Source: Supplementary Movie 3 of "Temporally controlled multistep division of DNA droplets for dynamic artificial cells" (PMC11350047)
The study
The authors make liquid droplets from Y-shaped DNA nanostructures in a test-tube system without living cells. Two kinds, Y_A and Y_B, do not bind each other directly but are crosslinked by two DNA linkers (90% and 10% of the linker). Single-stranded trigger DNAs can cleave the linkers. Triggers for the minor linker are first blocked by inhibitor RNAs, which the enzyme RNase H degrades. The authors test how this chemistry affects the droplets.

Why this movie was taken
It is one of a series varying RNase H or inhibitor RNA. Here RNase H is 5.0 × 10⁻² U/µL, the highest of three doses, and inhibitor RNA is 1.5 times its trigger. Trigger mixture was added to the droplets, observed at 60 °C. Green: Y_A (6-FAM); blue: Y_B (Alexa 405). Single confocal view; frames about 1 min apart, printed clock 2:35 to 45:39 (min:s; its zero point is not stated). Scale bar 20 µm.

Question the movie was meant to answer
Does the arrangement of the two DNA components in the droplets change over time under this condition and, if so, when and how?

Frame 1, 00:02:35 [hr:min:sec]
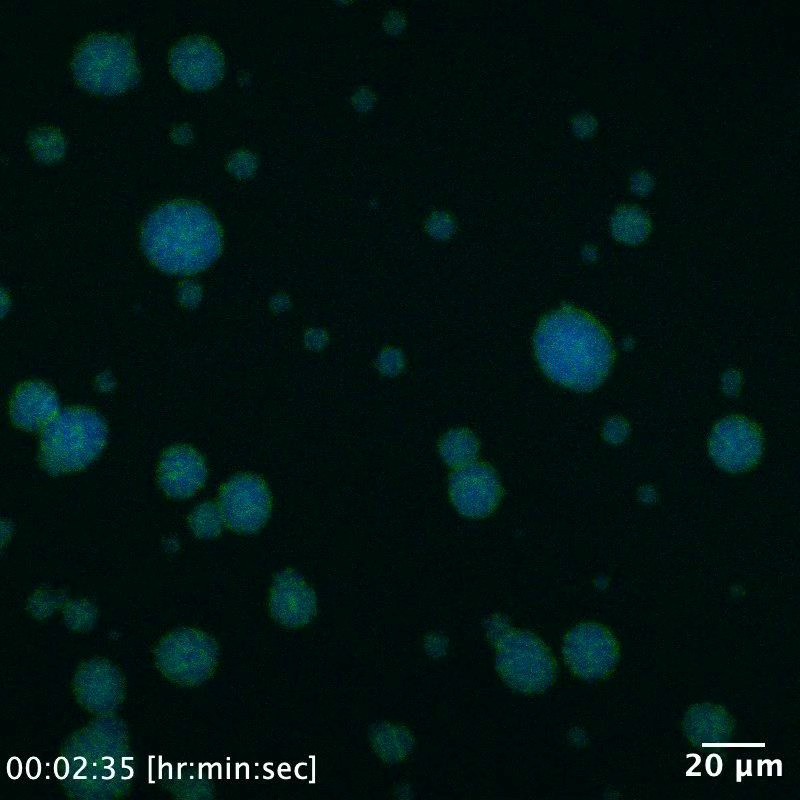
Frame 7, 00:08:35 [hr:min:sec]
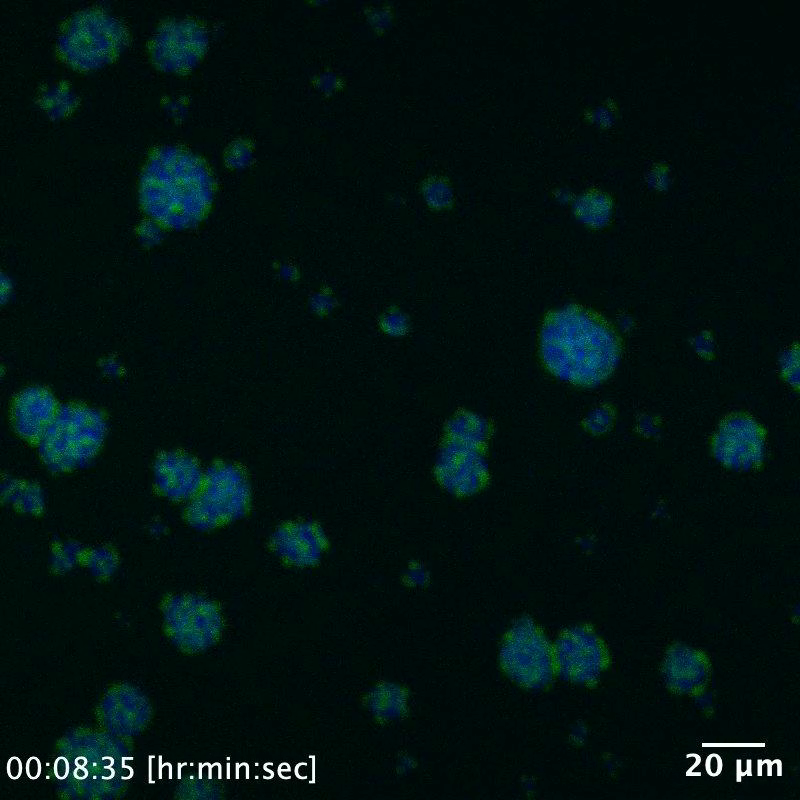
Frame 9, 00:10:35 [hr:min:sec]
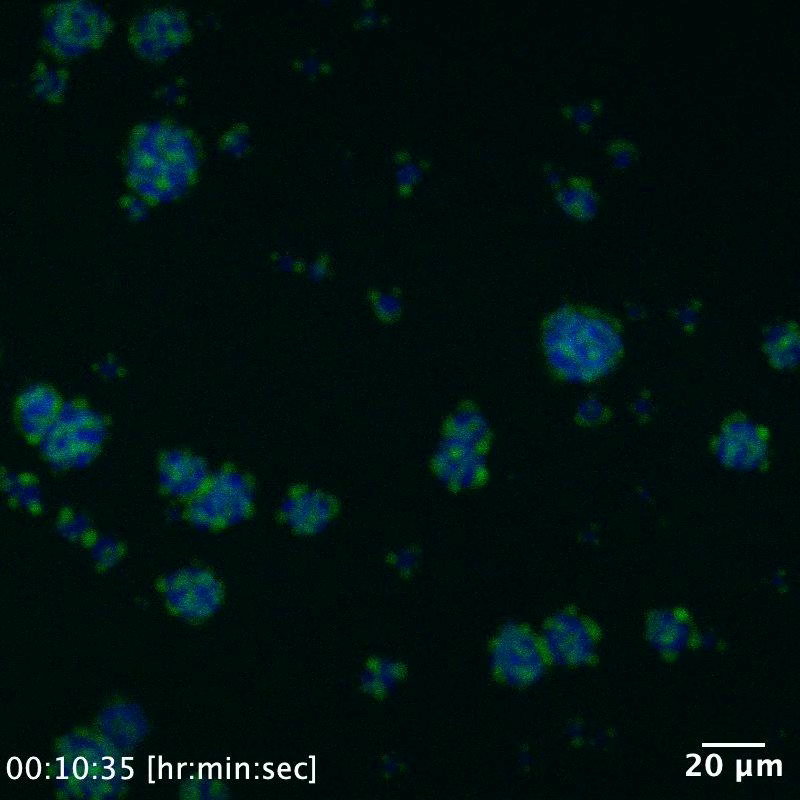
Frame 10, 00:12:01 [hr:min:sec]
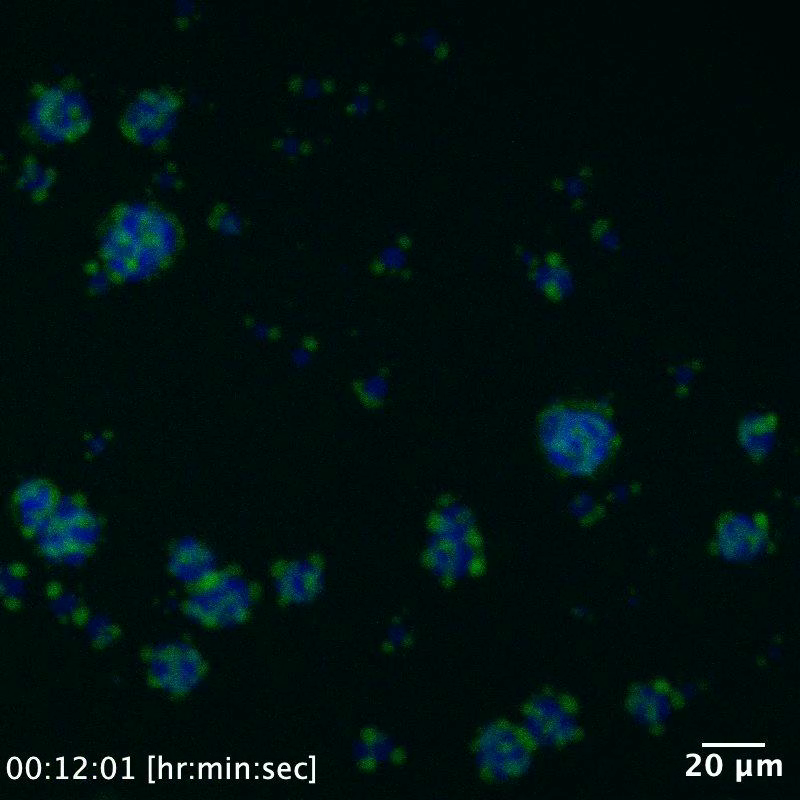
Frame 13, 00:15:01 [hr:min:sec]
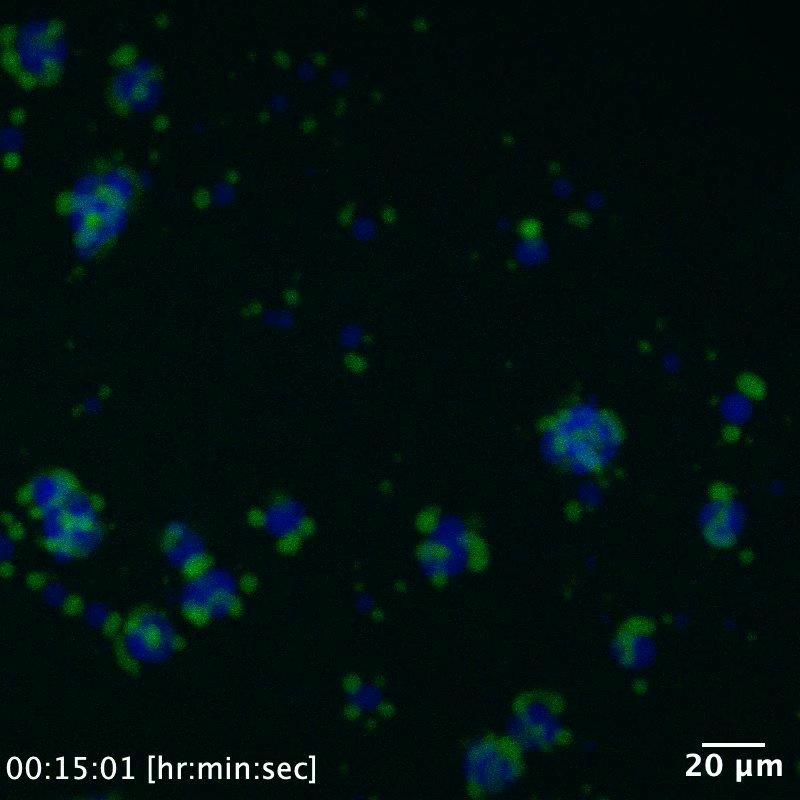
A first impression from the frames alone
Touching mixed droplets keep a Y_A-rich seam instead of coalescing. Frames: these two mixed droplets (about 15-20 µm) touch at 2:35 and remain two lobes for roughly 9 minutes, with a Y_A-rich line along their contact that becomes clearer by frames 5-7. Later, single-component bodies of similar size neck within a minute or two of joining and round up over about 10 minutes. Inference: either the fully linked network is much more viscous than the Y_A or Y_B phases, or the Y_A-enriched skin at the droplet surface slows fusion. If so, linker cleavage would fluidise the material as well as separate it. The notes read lobed droplets as slow fusion but do not address the seam.

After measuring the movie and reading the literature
Most touching mixed DNA droplets slowly merge
Touching mixed DNA droplets can show a line rich in one component at their contact, yet 8 of 10 followed pairs went on merging over minutes and 2 of 10 stalled; why is untested.

What is missing comes first. There is no no-trigger movie here, no z-stack, no FRAP and no usable Y_B pair, so neither viscosity nor a skin can be shown to set the fusion rate. What can be asked is whether the seam exists and whether touching mixed droplets fail to merge.

The seam exists. Along the left-edge doublet's axis, the contact has 1.13-1.30 times the typical green and 0.62-0.78 times the typical blue in frames 1-8. It is strongest at the start, so it does not build up steadily. Isolated mixed droplets have, on median, a green edge 0.87 µm outside the blue here and about 0.6 µm in S1 and S2, though individual droplets vary. Two such edges pressed together would make a seam; an optical contribution was not tested.

Failure to merge is not the rule. Of ten mixed pairs followed, eight went on merging and two stalled. The doublet itself widens its neck from 7.9 to 13.0 µm in eight minutes. Two other pairs in this field neck in two and four minutes, and five pairs in S1, S2 and S5 reach aspect ratios of 1.05-1.29. Pairs in S4 were seen by eye only.

Several results speak for the first reader. In this movie four of five pairs keep a Y_A-rich contact to frame 8 or 9, none of the five was measured to round up before division, and the doublet is the slowest to lose its waist. One S1 pair lingers for minutes at a neck ratio of 0.84-0.91, though with only a weak seam.

The two stalled pairs joined at frames 4-5, when green buds were present. A Y_A plug grows between them and the neck stays near 0.7 through frame 9. That buds meeting first caused the stall is an inference.

Rounding per unit size was slower in six of six mixed fits (0.61-1.10 min/µm) than in two of two Y_A fits (0.41 and 0.43). But one Y_A fit has four points, only one mixed fit is from this movie, and budding distorts shape. Neck growth disagrees in part: two mixed pairs necked as fast as the Y_A pair. Triggers for 90% of the linker were unblocked, so 'fully linked' is doubtful too.

Figures 2 and 4 and the text and supplement passages searched report no fusion rates or seams; other figures and the supplementary figure pages were not viewed. The nearest paper opened, PMC10044877, already shows minute-scale, size-dependent fusion of Y-motif droplets. What remains is a small new setting: a Y_A-rich contact between droplets that are unmixing, with two stalled pairs.

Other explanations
1. Mixed network has a higher viscosity/surface-tension ratio than Y_A: about 40%, compatible with the best reading. For: tau/l 0.61-1.10 (6 mixed pairs) against 0.41-0.43 (2 Y_A pairs). Against: P2 (0.70 -> 1.00 in 2 min) and S2 top (0.87 -> 0.99 in 1 min) neck as fast as Y_A (0.59 -> 0.98 in 3 min; 0.87 -> 0.98 in 1 min), although their smaller lobes are smaller; only 1 of 6 mixed fits is from the same movie as the Y_A fits; buds distort aspect ratio; mixed pairs were already partly fused when first seen; viscosity and tension cannot be separated. 90% of the linker has unblocked triggers, so 'fully linked' is doubtful.
2. Y_A skin slows fusion: about 20%. For: the two strongest early seams (S5, P1) took 6 and 7-8 min to near-full necks; P4 keeps its seam while still elongated. Against: the S5 seam vanishes without arrest; S1 top is slow with a weak seam, so seam strength and speed do not track cleanly; Y_A surfaces should bind each other (palindromic ends).
3. Optical edge (focal-depth difference or blur makes green look wider): about 25% for the early, weak seam. Not tested with beads. Green rises above lobe level in P1, which blur alone would not give without overlap; the P3/P5 plugs are plainly real.
4. P1 lobes overlap in depth: about 20%. Untestable in one plane.

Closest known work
PMC10044877 (opened, passages), 'Sequence-dependent fusion dynamics and physical properties of DNA droplets', is the nearest. Same: Y-motif droplets, minute-scale fusion, exponential fit to aspect ratio, fusion time scaled by length. Differs: single-component droplets, no demixing or linker cleavage. Left as new: a Y_A-rich contact between mixed droplets that are demixing, and 2 stalled pairs with a Y_A plug.
PMC11350047 (source, opened in part): same droplets; division only.
Not opened, abstract only: PMC11063173 (wetting and fusion of DNA coacervates), PMC8514506 (viscoelastic condensate fusion), PMC11788481 (simulated arrested coalescence), PMC7828815 (surface-directed spinodal decomposition).

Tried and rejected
Early neck runs had wrong seeds for some pairs (P1, P2 late, P4 in 19; Y_A pair in 22); re-run in checks. P2 aspect ratio rejected because P3 touches it from frame 4. S1 low neck and seam values after frame 2 unreliable. Y_B pair: tracking failed after one frame. A check output was cut before the S1 and rim rows; re-run in a check. Two folders on disk that I did not open (other1, other10) were not used. S4 by eye only.

